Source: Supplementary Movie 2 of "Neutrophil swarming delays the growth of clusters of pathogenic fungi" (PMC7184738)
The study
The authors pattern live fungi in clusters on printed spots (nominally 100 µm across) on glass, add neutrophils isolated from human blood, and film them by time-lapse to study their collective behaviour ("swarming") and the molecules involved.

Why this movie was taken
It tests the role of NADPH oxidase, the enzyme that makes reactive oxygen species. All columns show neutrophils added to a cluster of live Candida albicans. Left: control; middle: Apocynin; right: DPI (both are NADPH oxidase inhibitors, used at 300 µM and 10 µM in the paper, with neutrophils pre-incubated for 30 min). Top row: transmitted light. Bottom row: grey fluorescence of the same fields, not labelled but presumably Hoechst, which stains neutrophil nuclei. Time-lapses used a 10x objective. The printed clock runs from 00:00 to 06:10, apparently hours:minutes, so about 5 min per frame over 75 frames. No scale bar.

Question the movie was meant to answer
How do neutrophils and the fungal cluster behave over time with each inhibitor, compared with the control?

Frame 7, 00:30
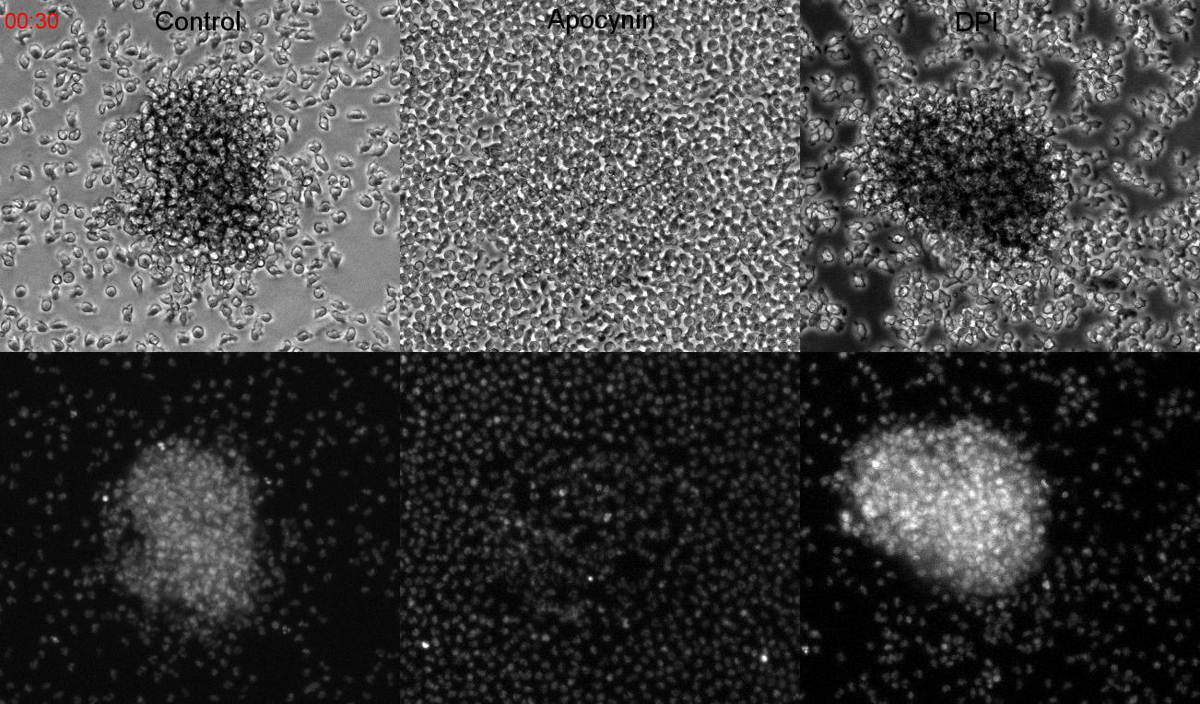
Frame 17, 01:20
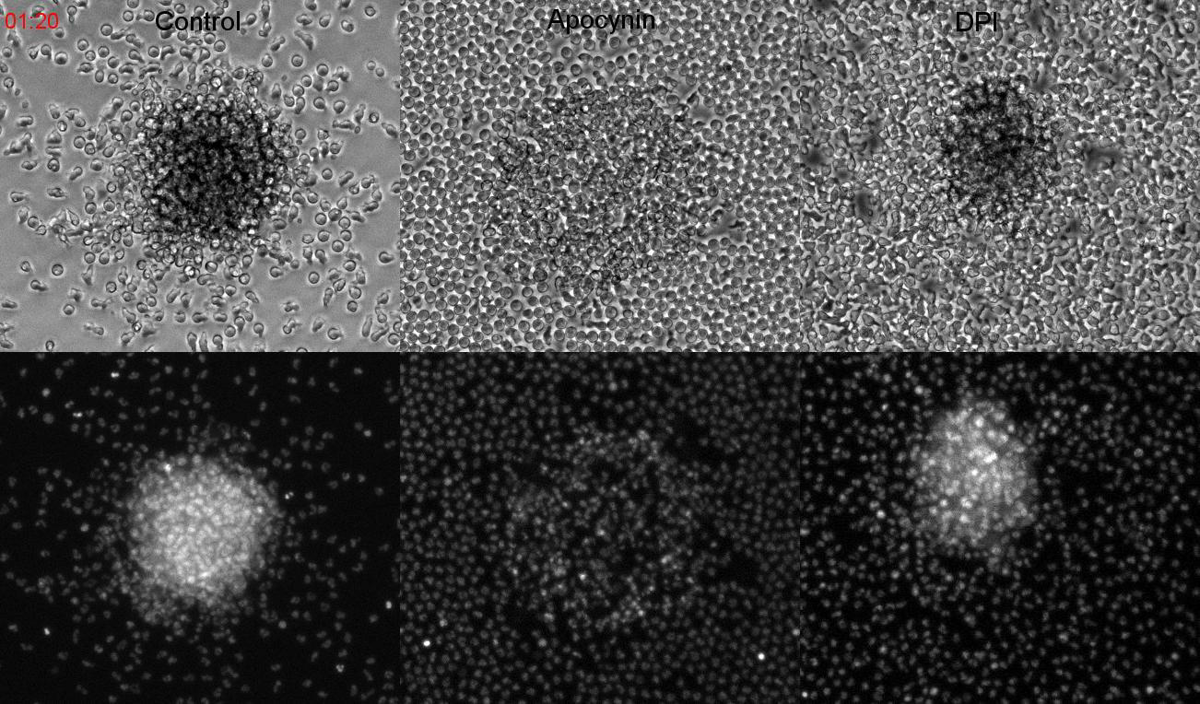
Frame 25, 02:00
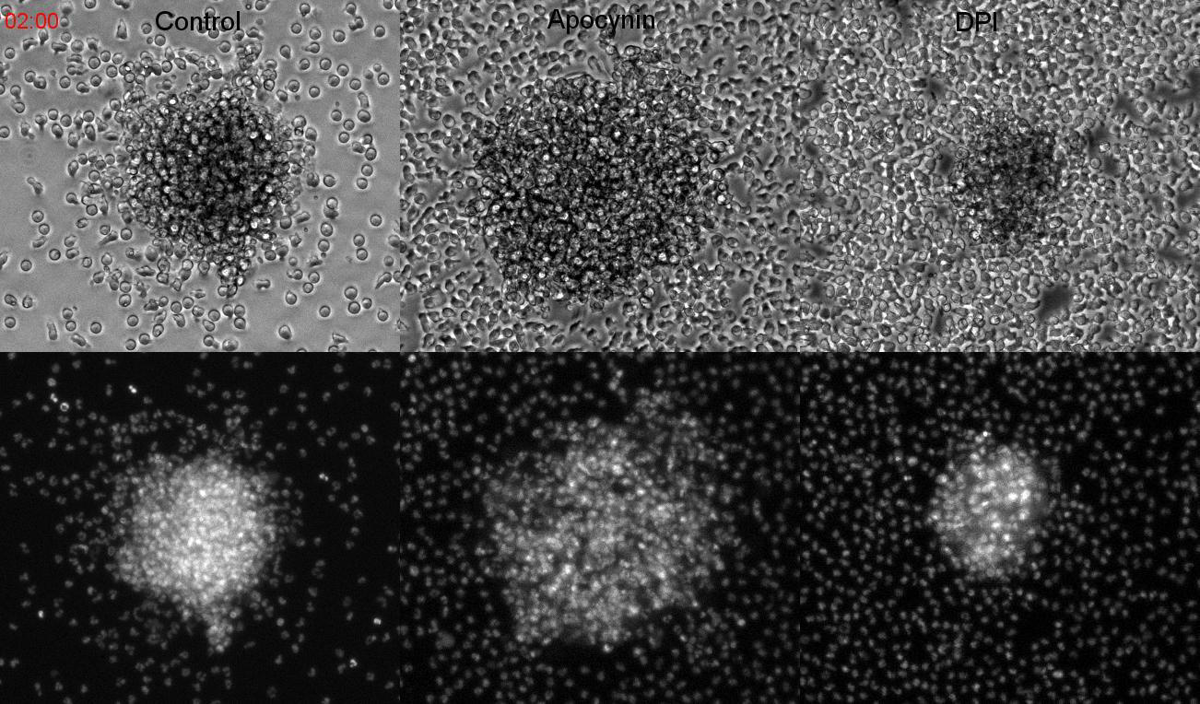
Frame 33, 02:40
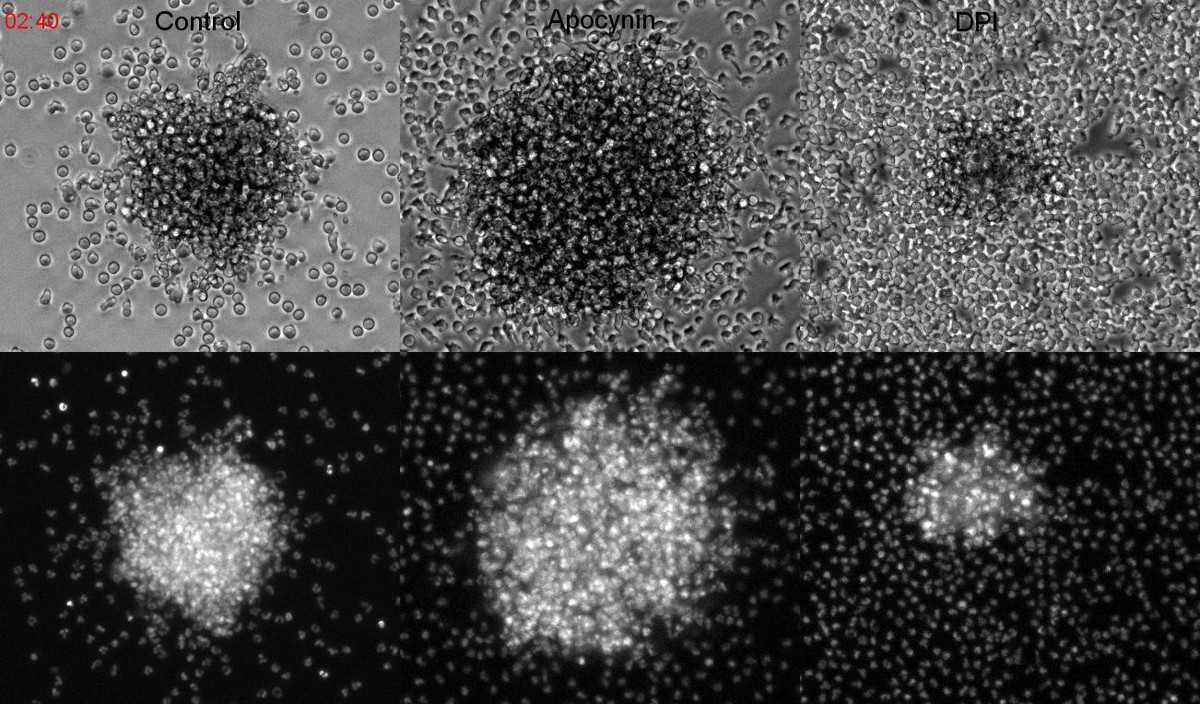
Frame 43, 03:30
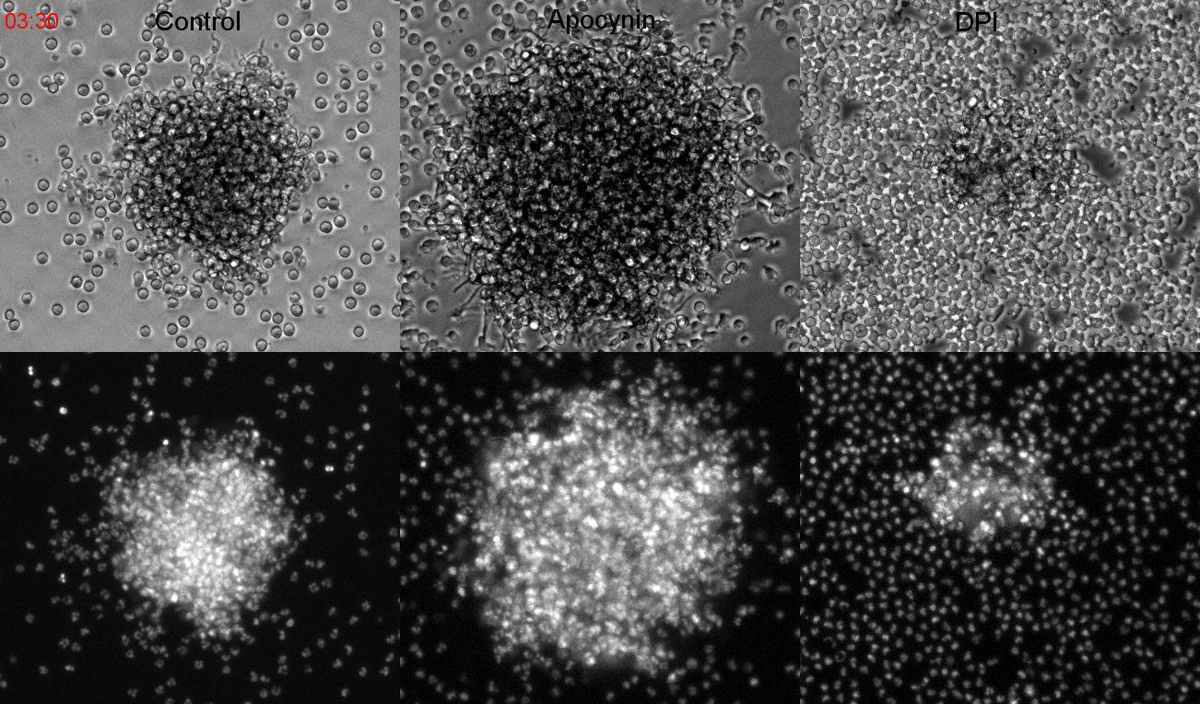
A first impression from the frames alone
Long silent lag, then an almost synchronous switch to swarming under apocynin. Frames: for about 95 min the carpet stays round and evenly spaced beside live Candida. Within roughly 10-20 min, neighbours then elongate, nuclei cover the patch and gaps open in the carpet. Knowledge: swarming is amplified by attractant relay (leukotriene B4). Inference: apocynin may raise the relay threshold or slow build-up of the trigger, leaving the relay itself able to run. Germination exposing new fungal ligands, or fading drug action, could supply the trigger. DPI did not delay onset, so oxidase loss alone is a poor explanation. An off-target effect of 300 µM apocynin on priming or lipid mediators is possible.

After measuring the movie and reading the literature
Drug-delayed neutrophil swarm starts as fungus germinates
In the one filmed field with the drug apocynin, human neutrophils around live Candida made only a small early response and settled down, then after about 95 minutes massed onto the fungus over roughly half an hour, at about the time fungal germ tubes became visible at the patch edge.

The cause of this switch cannot be tested here: there is one apocynin field, no fungal channel and no mediator readout, and the paper's own still-image spot responds later. What follows separates what is seen from what is inferred.

Seen. Control and DPI fields swarm by frames 3-5. In the apocynin field (1 of 1) nuclear signal over the patch is flat near 35 units until frame 20 (01:35), then reaches 76 by frame 24 and 133 by frame 29, while the carpet loses nearly half its nuclei. Nuclei also brighten about 1.3-fold, so this is not a cell count. All 8 patch sectors begin to rise at frames 21-23, and 29 of 36 field tiles unsettle at frames 20-22. No dependence on distance was found, but edge tiles soften slightly from frame 18, so strict synchrony is not shown. Drift, settling, saturation and splicing do not explain the rise.

The 'silent' part is wrong. Cells are irregular and mobile for the first 40 min. A ring-like accumulation lifts the patch/carpet ratio from 0.9 to 1.3 by frame 9 and then stalls; by one threshold its area even dips before the switch. Rounding comes later, and untreated neutrophils left outside a swarm also round up in Movie 1.

Inferred. In 2 of 2 edge regions examined, bulb-and-stalk objects that look like germinating yeast are clear at frames 19-20 and possible at 17-18. The paper's apocynin germination times, about 0.8-1.9 h, bracket the 1.6 h switch, and its authors say late recruitment came as hyphae grew outwards. I favour germination as the trigger at about 50%. Against it, the Supp Fig 7a spot is still small at 120 min, the average in Fig 4a grows gradually, and control neutrophils need no germination. A raised relay threshold is compatible but untested; fading drug action is not excluded although drug stayed in the medium.

The first reader's doubt about oxidase loss is supported: DPI does not delay swarming, CGD neutrophils swarm more, and the authors propose off-target effects.

The delay itself is published, plotted for 48 spots (Fig 4a). The paper says such recruitment 'usually' lacks a rapid phase; this field has one. A Mucorales preprint reports swarming at about 2 h with spore swelling, a close parallel. What remains new is modest: a two-step course and near-synchronous remobilisation of a settled carpet, in one field. Replicate spots with a fungal channel at one-minute intervals would test it.

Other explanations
1) Raised relay threshold or slow trigger build-up, relay intact (first reader's main idea): ~20% as sole cause. For: abortive first step, accelerating rise, 29 of 36 tiles unsettling at frames 20-22. Against: no mediator was measured; acceleration is typical of any swarm; not separable from germination.
2) Fading drug action: ~15%. For: motility returns abruptly. Against: apocynin stayed in the medium; other spots respond later or gradually, so no common wear-off time.
3) External disturbance or a neighbouring swarm: ~5%. For: no radial order in the carpet. Against: shifts <=1.5 px, cells move onto this patch.
4) Unknown or mixed: ~10%.
5) Settling, focus or drift artefact: rejected (<3%); carpet count is flat, then falls as the patch rises.
Separate question, cause of the initial delay: off-target apocynin effect likely, ~75%. DPI does not delay (1 of 1 field here; 36 spots in Fig 4a), CGD neutrophils over-swarm, authors cite off-target action and Rho kinase. Not tested here.

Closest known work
Nearest: PMC7184738 (source, opened). Same assay, drug and delay, linked by the authors to hyphal outgrowth; differs by calling recruitment usually gradual. What is left as new is only the two-step course and near-synchronous remobilisation of a settled carpet, in 1 field.
PMC12636483 (preprint 2025, opened at passages): mouse neutrophils cluster on Rhizopus delemar at about 2 h, with spore swelling; fixed pre-swollen spores trigger it, dormant ones do not. Same: change of fungal form precedes a delayed swarm. Differs: other fungus, no drug.
PMC12256248 (opened at passages): Candida hyphae as swarm targets, called highly potent in the abstract; no apocynin passage found.
PMC11705959 (opened at passages): SYK inhibitors cause early failure of recruitment in this assay; no delayed switch found.
PMC7525285 (opened at passages): apocynin/paeonol mixture impairs human neutrophil chemotaxis only at high dose.
PMC9576560 (opened, word search only; nothing on delay or apocynin). PMC7372224, PMC7781602, PMC10880102: search listing only.

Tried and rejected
Settling, drift, saturation and splicing as causes. Radial wave: none resolved at 5 min per frame, though edge tiles soften slightly earlier. Nuclear eccentricity of the carpet: no step (0.63-0.70), so the measure did not confirm elongation, which is seen by eye in transmitted light. Inward-drift tracking: failed its positive control. Seven literature searches found no abrupt delayed swarm under apocynin; weak evidence of absence.

